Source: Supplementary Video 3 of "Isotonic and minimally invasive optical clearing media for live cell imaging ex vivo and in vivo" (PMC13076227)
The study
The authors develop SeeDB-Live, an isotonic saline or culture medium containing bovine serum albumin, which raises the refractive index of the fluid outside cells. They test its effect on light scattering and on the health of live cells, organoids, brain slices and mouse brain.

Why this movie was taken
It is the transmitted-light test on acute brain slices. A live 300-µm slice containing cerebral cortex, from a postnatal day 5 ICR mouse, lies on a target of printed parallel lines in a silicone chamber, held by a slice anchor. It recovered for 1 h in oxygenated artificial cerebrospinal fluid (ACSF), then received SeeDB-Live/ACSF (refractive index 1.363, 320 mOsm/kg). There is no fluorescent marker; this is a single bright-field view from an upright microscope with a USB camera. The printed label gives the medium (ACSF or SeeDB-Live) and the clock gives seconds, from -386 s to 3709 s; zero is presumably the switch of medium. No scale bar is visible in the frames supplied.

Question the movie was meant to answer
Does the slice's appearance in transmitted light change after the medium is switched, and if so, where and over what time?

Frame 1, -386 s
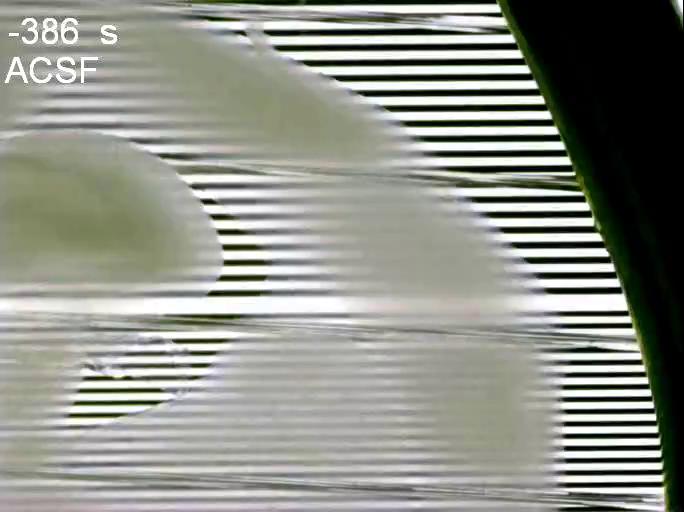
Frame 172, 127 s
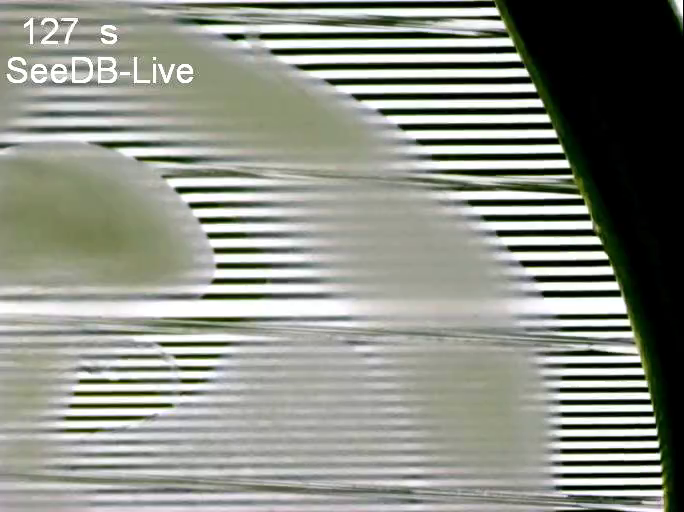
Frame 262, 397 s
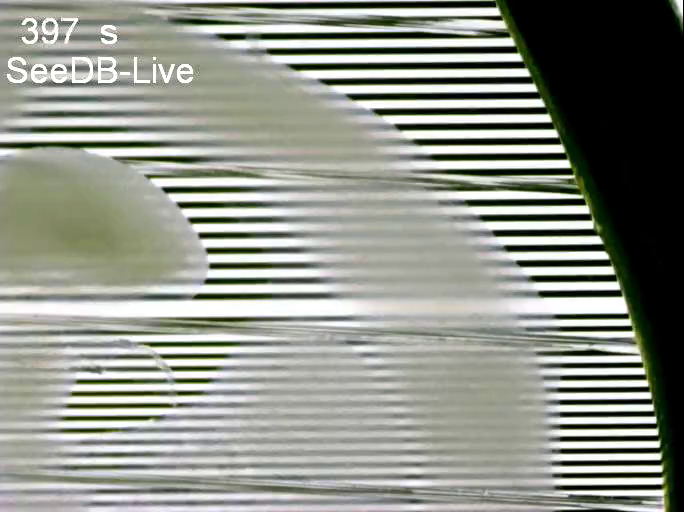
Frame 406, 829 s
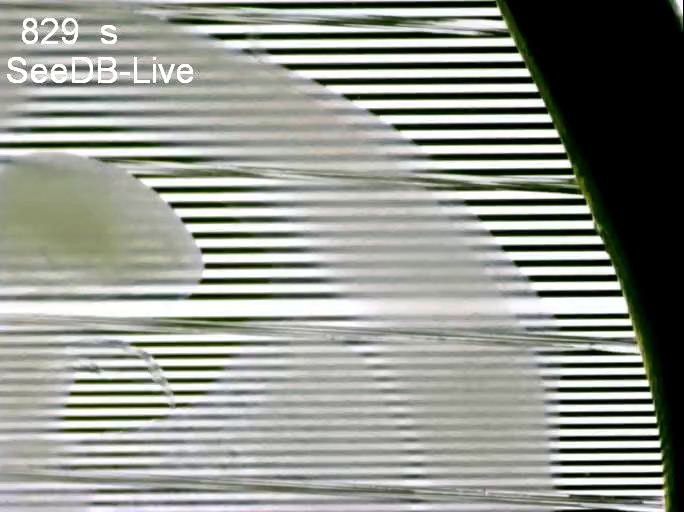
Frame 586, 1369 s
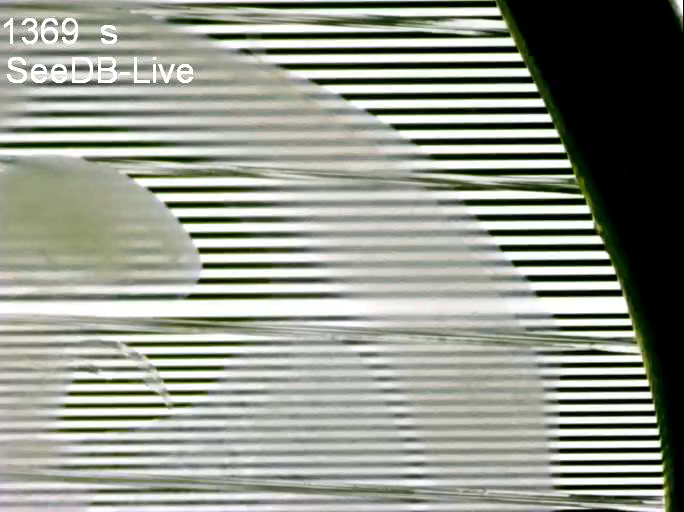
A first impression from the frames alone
The deeper structure's edge retreats after the medium switch, before its own clearing is obvious, and does not rebound. Seen: the edge is steady in ACSF, has already drawn back by 82 s, keeps creeping back to about 1369 s, and then holds to the end. The total is about one and a half target-line spacings at both the upper edge and the tip. The lines uncovered there are crisp, so this is not just a clearing rim. Lines emerge inside the structure only later. Established: before a large solute fills the extracellular space, its colloid osmotic pressure can draw interstitial fluid out of tissue, even when total osmolality is near normal. Inference: early onset fits such a fluid loss, but a purely transient oncotic effect should relax as albumin enters, and no rebound is seen. That leaves a lasting volume loss, a response to a change in osmolality (the ACSF value is not given), or settling or sliding in a denser medium.

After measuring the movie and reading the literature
Brain slice edges pull in under albumin medium
In one live newborn-mouse brain slice, the free edges began to pull inward as soon as the albumin clearing medium arrived, before the tissue became clear, and they did not come back within an hour; why is untested.

The tests that would settle the cause are missing: there is no ACSF-to-ACSF exchange, no thickness measurement, no measured ACSF osmolality and no washout. This is also a single slice. What follows is therefore firm for the motion and tentative for its reason.

The motion is real. In ACSF the edge of the rounded deep structure is nearly still. At the switch to SeeDB-Live it starts to retreat with no measurable delay, in 8 of 8 usable line rows, and is half finished by 298 s. Its tip ends about 22 px back, or one and a half line spacings. Target, chamber and threads move about 1 px or less, apart from one unreliable sideways reading. At the halfway point the target lines seen through the structure have made only about 5-7% of their eventual gain, so retreat leads clearing. The edge never rebounds; it creeps in slightly more after 1369 s.

A rigid slide does not explain it alone. The same tracking in ACSF gives medians within 1 px for every region. Over the full run the rim moves -29 px, the interior -11 px, the ventral tissue across the gap +14 px near the gap and +9.5 px deeper, and the outer cortical edge -5.5 px. Facing margins therefore part, and motion fades inward. This suggests contraction, but the interior's shared motion allows some sliding, and the flap may have tilted.

Several results count against a large general shrinkage. A HeLa spheroid keeps its size within 0.5%, and in vivo cortex changes no more than in ACSF alone. In the peer review file, a whole slice looks at most a few per cent narrower after clearing. None of the five other movies repeats the effect, though only slices with visible free margins could show it.

A plausible driver is colloid pressure. By calculation from the recipe the ACSF is near the medium's 320 mOsm/kg, while dense albumin exerts kilopascals on soft tissue (established knowledge). Acute slices swell in ACSF, so the medium may be undoing that. Lack of rebound argues against a purely transient oncotic effect but not against a lasting one. A published study shows large excluded polymers drain tissue matrix while small ones barely do; albumin's modest size makes the analogy uncertain.

The paper reports spheroids unchanged and, in the passages and figures read, says nothing of slice retraction. I call it a new case of a known kind, of practical interest to users of the medium.

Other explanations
1. Sliding or flow drag of separate pieces: about 10% as main cause. For: the interior shares about 11 px of the rim's 29 px. Against: opposed directions, graded motion, fixed threads and target.
2. Tilt, lift or flattening of the loosely held flap in denser medium: about 20%. For: flap moves more than the rest; upper edge changes shape; still at frame border; whole slice in R11d changes little. Against: smooth course and retreat of other margins too. Needs z data.
3. Small-solute osmolality or divalent-ion step: about 15% as a contributor to contraction. Baseline value not found; recipe argues against a large step.
4. Optical effect (cleared rim, edge refraction): about 5%. Against: uncovered lines are full contrast, interior patches move, retreat precedes clearing. The fuzzy inner cortical edge may partly be this.
5. Active contraction or spreading depolarisation: about 3%; not specifically tested.

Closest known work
PMC8064752 (opened), nearest: 5 kPa of large excluded dextran removes 63% of Matrigel bead volume and up to 15% of aggregate volume by draining interstitial water; small permeating dextran (70 kDa) hardly does. Same: a macromolecule bath shrinking soft tissue. Different: dextran and tumour aggregates, not albumin and brain slice; albumin's size is nearer the non-compressing class, which counts against a simple exclusion account.
PMC10406937 (opened): acute mouse brain slices swell in ACSF (volume factor 1.3 at 4 h); opposite sign, no albumin.
PMC2801660 (opening only): ventricular hyperosmolar dextran and hydrocephalus.
Left as new: the time course of edge retreat relative to clearing in one live slice in a nominally isotonic albumin medium. My few searches gave no direct report.

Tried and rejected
A first edge mean with a spurious row (corrected). Upper-edge threshold finder and dark-row finder for the lower gap locked onto target lines. Rows 105-135 and 188 of the outer cortical edge and row 352 were unreliable and are not used. Two tracker runs printed nothing. The tracker's synthetic stretch test erred by up to 6.5 px, so only group medians are used; patches below quality 0.7 were dropped in a check, including 8 of 35 interior ones. Video 10 spacing set aside (focus). Fig. 2b,c as a second example was withdrawn. Micrometre scale (about 145 um at the tip if the line period is 100 um) is inferred from Fig. 2, not verified for this movie.

